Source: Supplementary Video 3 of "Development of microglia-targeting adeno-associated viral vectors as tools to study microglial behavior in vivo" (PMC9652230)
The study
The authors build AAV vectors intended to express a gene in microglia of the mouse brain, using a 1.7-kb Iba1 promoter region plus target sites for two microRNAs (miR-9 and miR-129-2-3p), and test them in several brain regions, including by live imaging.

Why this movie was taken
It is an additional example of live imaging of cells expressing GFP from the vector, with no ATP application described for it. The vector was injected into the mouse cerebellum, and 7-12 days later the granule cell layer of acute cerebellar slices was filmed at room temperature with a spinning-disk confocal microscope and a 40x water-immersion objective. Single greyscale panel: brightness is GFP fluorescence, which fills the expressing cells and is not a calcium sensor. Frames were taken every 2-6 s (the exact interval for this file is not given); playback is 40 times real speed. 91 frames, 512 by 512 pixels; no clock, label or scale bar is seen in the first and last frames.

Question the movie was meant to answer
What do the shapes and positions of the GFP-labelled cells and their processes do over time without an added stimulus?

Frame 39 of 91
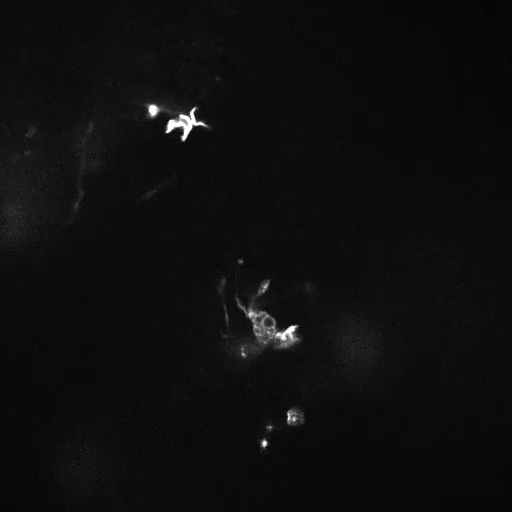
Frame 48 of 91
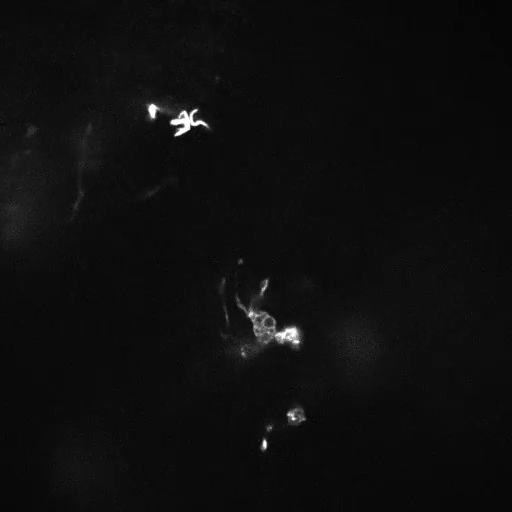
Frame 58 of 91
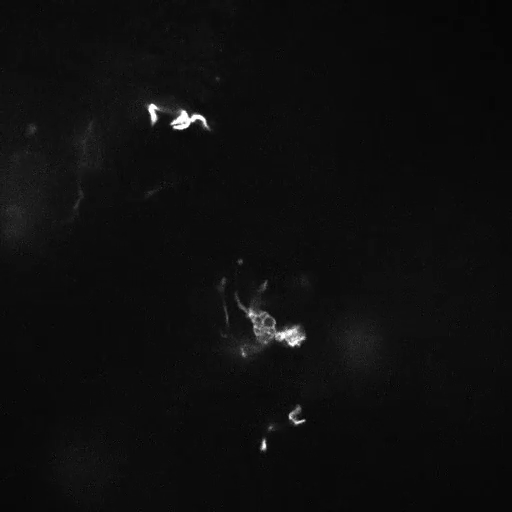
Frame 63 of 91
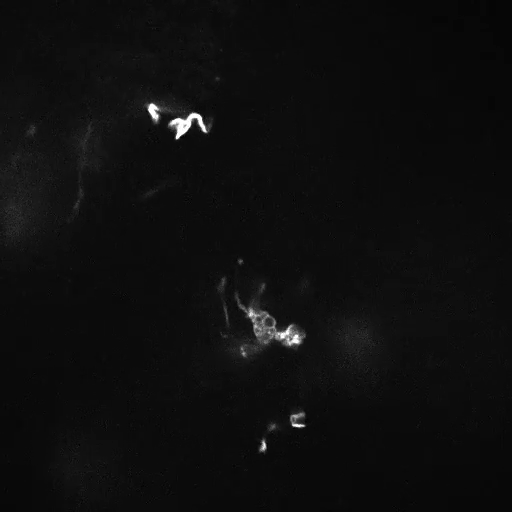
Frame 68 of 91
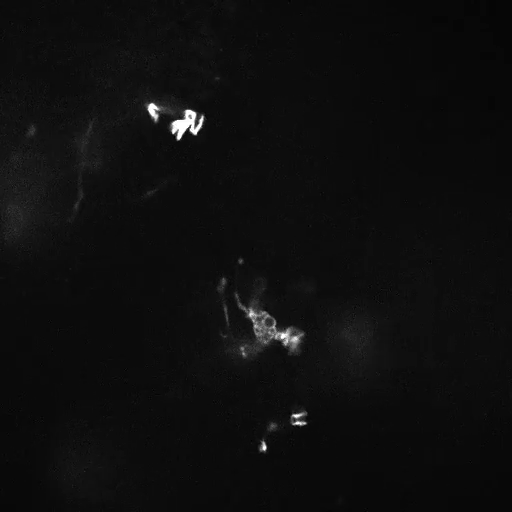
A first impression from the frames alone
Folds repeatedly close around small dark pockets that vanish with no visible uptake. Seen: ridges meet around dark gaps in the bright ending (about frames 35-39, 63-67, 78-85) and in the central lobe (about 79-88). Each gap then opens or disappears, and no new vacuole appears in the body. Established: ruffles that meet can form macropinosomes in macrophages. Inference: these may be failed or sampling cups, with closure much more common than retention. One optical section cannot show sealing, and saturation may hide small spaces in the bright ending.

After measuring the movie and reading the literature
Microglial folds close on gaps, then lose them
In films of brain-slice microglia, folds at four process endings closed around small dark gaps eight times; one gap reopened and seven faded, but one blurred optical slice cannot show whether anything was sealed in or swallowed.

What cannot be tested comes first. Whether a gap was sealed, and whether anything was taken up, needs a fluid dye and z-stacks. These films have one plane and a cytosolic label.

What is seen is real. Microglial endings carry bright ridges that bend and meet around dark gaps. A pit detector finds four clear gaps in the bright ending, near frames 35-38, 63-66, 68-73 and 76-84, and a weaker one in the central lobe at 82-88. The 63-66 dimple is nearly saturated and is the least secure. Drift and repeated frames are excluded. Against this, two large soma vacuoles persist in 91 and 89 of 91 frames.

The behaviour recurs in two of four other films opened. One ending in unstimulated Video 2 does it twice, and one tip in Video 4 does it after ATP. Video 1 gave none; Video 5 showed open cup-like bulbs but no detected closure. In all, eight events at four endings: one visibly reopens, seven fade in place.

The simplest account, which I hold at 0.45, is ruffling sheets crossing the section, with loops that are open out of plane. The reopening gap at 35-41 and the half-bright rim of the early 73-85 gap favour it. Other results do not. Seven of eight gaps do not reopen. The first ring in Video 2 holds a steady rim while its gap shrinks from 23 to 4 pixels, as a closed pocket would. I had argued that gaps whose floor and rim brighten together were never sealed, but simulated sealed pockets brighten too once they are near the blur size, so I withdraw that. Failed cups (0.25) and real uptake (0.2) stay open.

The reader's 'no visible uptake' is literally true but weak. Synthetic vesicles were recovered in 30-62% of trials in the bright ending, fewer if clipped, 22-69% in the lobe and 46-92% in the soma. The bright ending's soma is out of view and the lobe gap goes two frames before the film ends. Closure cannot be said to be commoner than retention.

The source paper uses the films only to show basal and ATP-raised motility; Fig. 6a contains an unremarked ring. The nearest paper opened, PMC7250868, already counts cups that form and retract in slice microglia, and PMC8355319 shows closed-looking macrophage ruffles collapsing under PI3-kinase block. What remains is a set of close-up examples in cerebellar cells, useful for planning a dye experiment.

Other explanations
(a) Failed or sampling cups, closing without retention (the reader's inference): 0.25. For: near-complete rings, most fade in place, one ending does it twice. Against: sealing is not shown in any of 8 events; no tracer.
(b) Real uptake of vesicles too small, blurred, saturated or out of plane to see: 0.2. For: low recovery of synthetic vesicles; the bright ending's soma is out of view; the central soma holds vacuoles already. Against: soma pit count steady, with 277/300 recovery at 3.5 px but only 139/300 at 1.5 px; lobe event has only two or three frames of follow-up.
(c) Blur and saturation create or hide the gaps: 0.08 as whole cause. For: the 58-67 dimple's floor exceeds 180. Against: lobe pocket and early 73-85 gap have floors of 39-67.
(d) Drift, focus jump or repeated frames: 0.02.

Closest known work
Nearest: PMC7250868 (opened, passages): two-photon of CX3CR1-GFP microglia in spinal cord slices. Same: cups form and retract (example about 4 min); 3.13 cups per 30 min control, 15.0 after injury; mean life 5.6 and 8.5 min; one phagosome seen moving to the soma. Differs: volumes about 1 min apart, whole cup life; here fast single-plane films of cerebellar cells and the closure of each gap.
PMC8355319 (opened, passages): lattice light-sheet, cultured macrophages. Same: colliding ruffles make most macropinosomes; under LY294002 shapes that look closed collapse back. Differs: 3D, PI3K probe, failures quoted are under drug.
PMC8203412 (abstract only): RAW264 cups whose closure is not completed while Rac1 is active.
PMC7616836 (opened for a word search, no match).
Left as new: frame-by-frame examples of gap closure and loss in cerebellar microglia; no rate and no mechanism.

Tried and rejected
Dropped: the argument that floor and rim brightening together means 'never sealed' (simulation, a check, shows shrinking sealed pockets and narrow open slits overlap). Dropped: 'no new vesicle' as evidence of non-retention. First crops misplaced. The lobe injection crashed in a check and was rerun in a check. Video 2 track at (77,401) is a soma vacuole, Video 5 tracks near (201,274) are dim soma interior, Video 4 tracks 50-59 and 146-180 are the soma outline arch. Some narrow-slit simulations gave no enclosed pit or an invalid 10/10 value, and are not used. Cannot be run: tracer retention, z-stack, membrane marker. Frame interval of this file is not given, so durations are in frames.

